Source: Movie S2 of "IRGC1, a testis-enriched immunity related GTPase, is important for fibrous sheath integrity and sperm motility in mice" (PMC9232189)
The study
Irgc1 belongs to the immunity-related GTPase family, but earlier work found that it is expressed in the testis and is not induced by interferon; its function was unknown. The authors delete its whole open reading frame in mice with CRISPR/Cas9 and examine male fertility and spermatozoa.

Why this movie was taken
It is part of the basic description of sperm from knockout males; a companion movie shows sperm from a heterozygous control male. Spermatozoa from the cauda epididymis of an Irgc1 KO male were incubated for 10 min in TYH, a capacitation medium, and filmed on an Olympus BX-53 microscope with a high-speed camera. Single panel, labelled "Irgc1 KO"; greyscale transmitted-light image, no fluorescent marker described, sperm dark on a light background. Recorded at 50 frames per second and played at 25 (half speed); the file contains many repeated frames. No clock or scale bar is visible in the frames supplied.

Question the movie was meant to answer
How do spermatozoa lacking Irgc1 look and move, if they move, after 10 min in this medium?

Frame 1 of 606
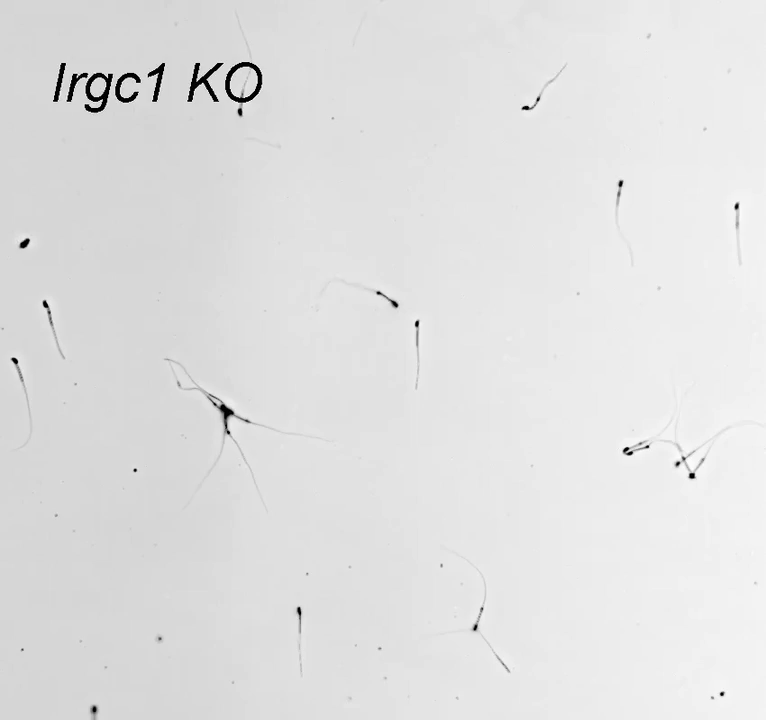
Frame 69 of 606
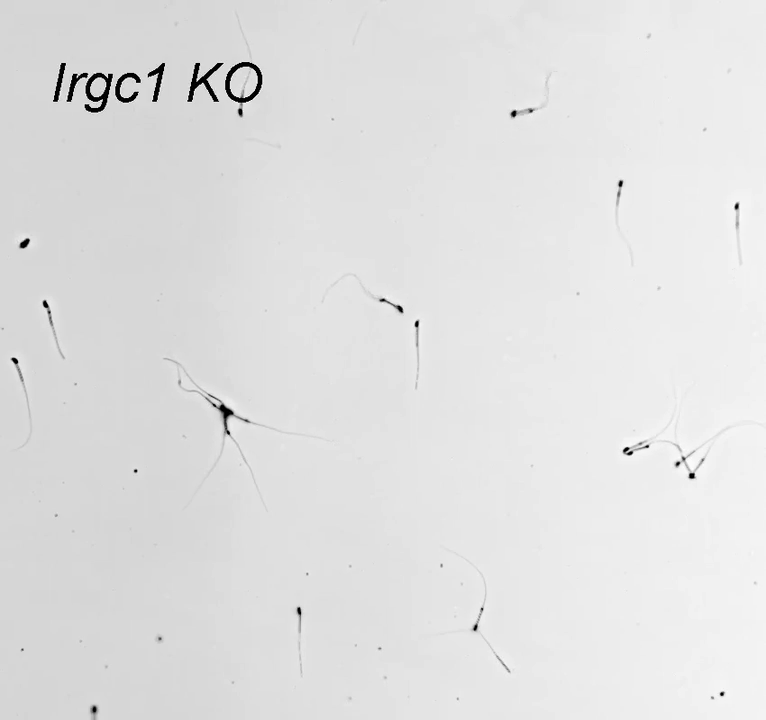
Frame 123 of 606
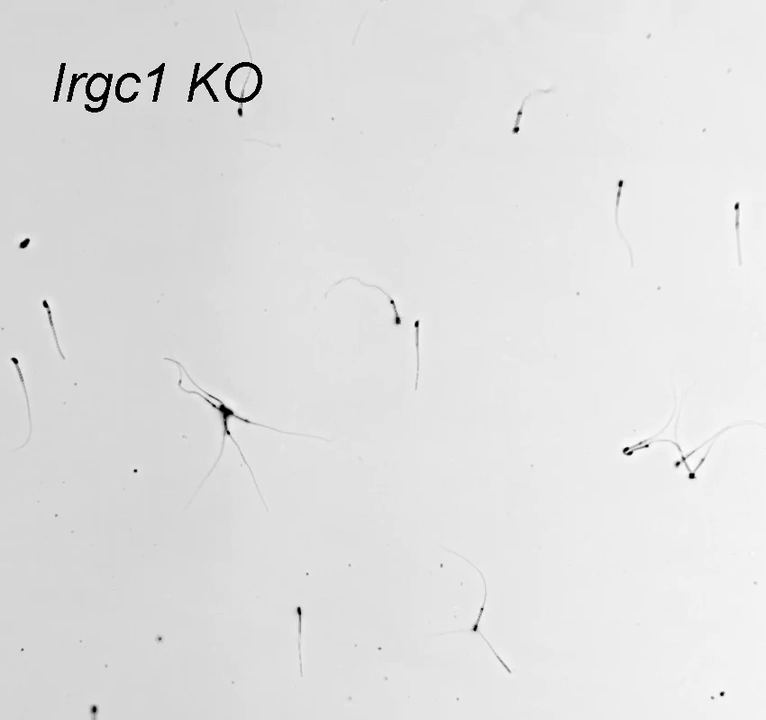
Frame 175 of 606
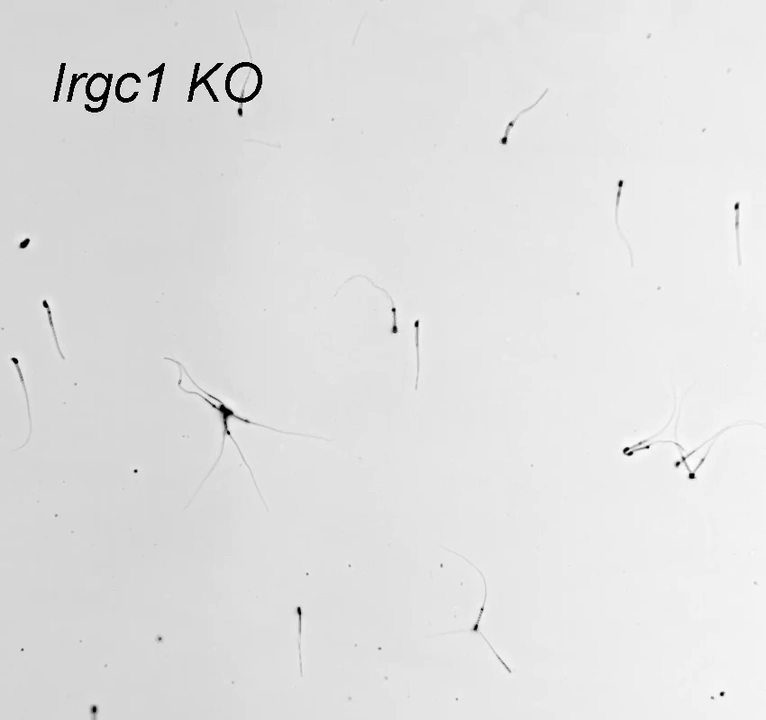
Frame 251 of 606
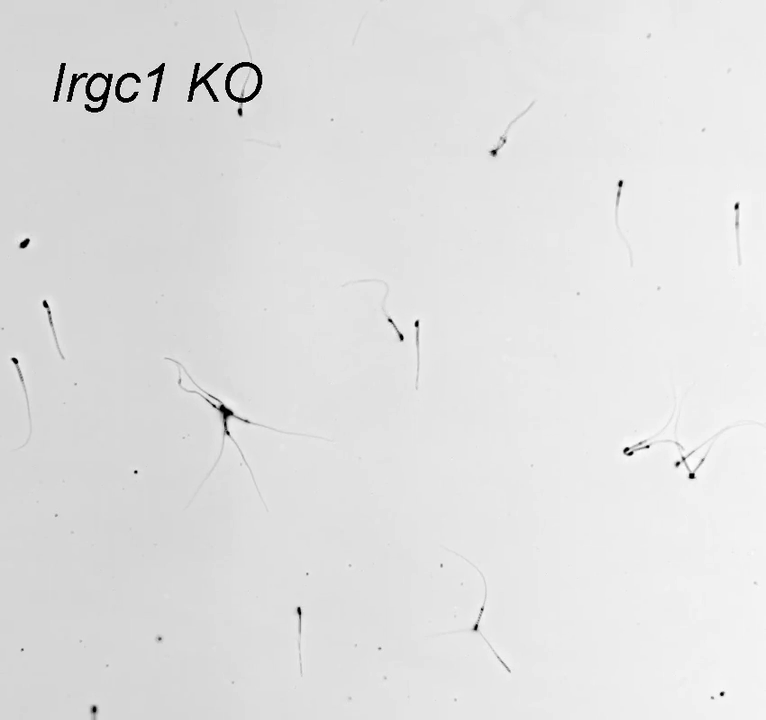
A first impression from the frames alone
Bends in the principal piece look hinge-like: sharp corners in otherwise fairly straight segments. Seen: the central tail has a nearly right-angled corner partway along its principal piece (frames 311, 346) and later a sharp V (466-605). The second swimmer's tail turns abruptly at 449, 484 and 570, and one clustered flagellum has a kink. By eye, the central corner stays about as far from the node at frame 35 as at 587, and about as far from the tip, so it travels with the cell and hardly moves along the tail. Known: a propulsive bend spreads curvature and travels tailward, and the fibrous sheath sets principal-piece stiffness. Inference: a locally soft or damaged site in the principal piece (fibrous sheath, outer dense fibres or axoneme) could collect the bending and keep it from pushing fluid. The notes looked mainly to dynein switching and midpiece stiffness; this places a possible structural fault further back.

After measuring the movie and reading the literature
One knockout sperm swims with a fixed bend
One of the two free-swimming Irgc1 knockout sperm in the movie keeps a bend at the same point, about 60% along its tail and always curved the same way, while the tail beyond it moves little; no other cell in the movie shows this bend, and its cause was not tested.

First, what counts against a wider claim. The fixed bend is in 1 of 2 free knockout swimmers. None of 6 static knockout tails longer than 80 px has a tight bend at the same site. Control sperm also hold fixed bends: one anchored moving cell with a curled tail tip and one immotile cell with a sharper bend nearer the head. The tests that would show a cause, electron microscopy at the bend and reactivation without membrane, cannot be run on a movie.

What is seen is one clear cell. A normal mouse sperm tail bends in waves that run backward, so any point curves one way and then the other. I traced the central swimmer from head to tip. A tight bend sits at 57-60% of tail length in all six successive time windows and keeps its sign in 294 of 294 frames. Its angle opens and closes between about 23 and 109 degrees, and tangent fluctuation falls from 16-19 degrees just ahead to 5-8 degrees beyond. The cell travels 75 px meanwhile, so the bend belongs to the tail, not the glass. In some frames the sharpest curvature lies nearer the head instead.

The first reader's other examples fail. The second swimmer's bends move and reverse, and the cluster kink is in immotile cells. Sharpness is ordinary: control tails bend as sharply. Fixity was absent from 14 traced control swimmers, but those traces are short and patchy, and weak distal motion is not clearly outside the control range.

What is untested is why. A local structural fault would fit the paper, whose main result is a disorganised fibrous sheath with axoneme damage worst distally. A passive distal axoneme, or an ordinary bent tail, fits nearly as well. The bend lies near the drawn border where outer dense fibres fall to four or fewer (Fig. 4A), and four static short tails and the short swimmer end close by, at 59-67 px. Three headless filaments lie in the field, but a shared detector could not show them to be specific to knockout. A shared site for bending and breaking is therefore a guess, at about 0.1.

The paper does not describe a fixed bend in its text or in Figs 3, 4 and the graphical abstract; images of Figs S1-S4 were not seen. The nearest opened work is Odf4, where a fixed bend divides moving from still tail, and Tex44, where beating breaks a weak junction; both lie nearer the head. What remains new is one described cell. Mapping bend positions in many knockout and control sperm would decide it; scattered positions would end the idea.

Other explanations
1. Ordinary bent tail from handling, osmotic shock or ageing, unrelated to genotype: about 0.35. For: fixed bends in control; 0 of 6 static long KO tails share the site. Against: no direct evidence.
2. Passive distal axoneme (abnormal doublets in 71% of distal sections, Fig. 4D), bend marking the active/passive border: about 0.3, overlapping with the favoured reading. For: weak distal motion. Against: the bend is always one-sided, so a set shape is also needed.
3. One-sided dynein stall in a structurally normal axoneme, as in Kif9 mutants (PMC7136151): about 0.15. For: sign never reverses. Against: confined to one 20 px stretch while the tail in front swings both ways (30-50 px turning -43 to 62 deg).
4. Adhesion of the distal tail to glass: below 0.1; the distal segment rotated and advanced.
5. Tracing or compression artefact: below 0.05 for this cell; stable length, 100% sign consistency, and the same measure finds no fixed bend in the second swimmer.

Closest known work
Nearest: PMC9941515 Odf4 KO (opened passages): hairpin flagellum with immotile midpiece and motile principal piece, that is, a fixed bend dividing moving from non-moving tail. Differs: bend at the droplet/annulus and the motile side is distal.
PMC11094962 Tex44 KO (opened passages): hairpin bends rising 12% to 80% along the epididymis, ascribed to breakage of a weak midpiece-principal piece junction. PMC7827751 Cabs1 KO (opened passages): bent tails at the annulus. Both differ in site.
PMC7136151 Kif9 (opened passages): one-sided bending, no structural defect.
PMC9502204 Cabyr KO (opened passages): fibrous-sheath mutant with altered movement; no fixed bend in the passages read.
PMC11276731 review (opened passages): Akap3/Akap4 KO shorten the principal piece.
PMC9232189 (source, opened): see above.
Left as new: only a description of one cell whose fixed bend lies in mid principal piece. Searches found no paper placing such a bend there, but cover only open titles and abstracts.

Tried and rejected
Fixed hinge in the second swimmer: rejected. Sharpness as a KO feature: rejected, control bends are as sharp or sharper. Shared bend site in other KO tails: 0 of 6. Free tail pieces as a KO feature: one detector on both median fields picked 5 objects in KO (3 headless filaments, 2 parts of the right-hand cluster) and 7 in control (label, parts of sperm, 1 faint streak, and 3 filament-like objects cut by the frame edge); 3 against 0 fully in frame, one field each, cannot separate genotypes, and their lengths by this detector are 22-43 px, not the tight 33-36 px of manual tracing. Distal damping as KO-specific: not established; control ratios of beating cells 0.57-2.77, several near the KO 0.36. Propagation lag: inconclusive. The -0.96 correlation is largely built in and not used. Windowed centroid is biased and not used. Adhesion: rejected.

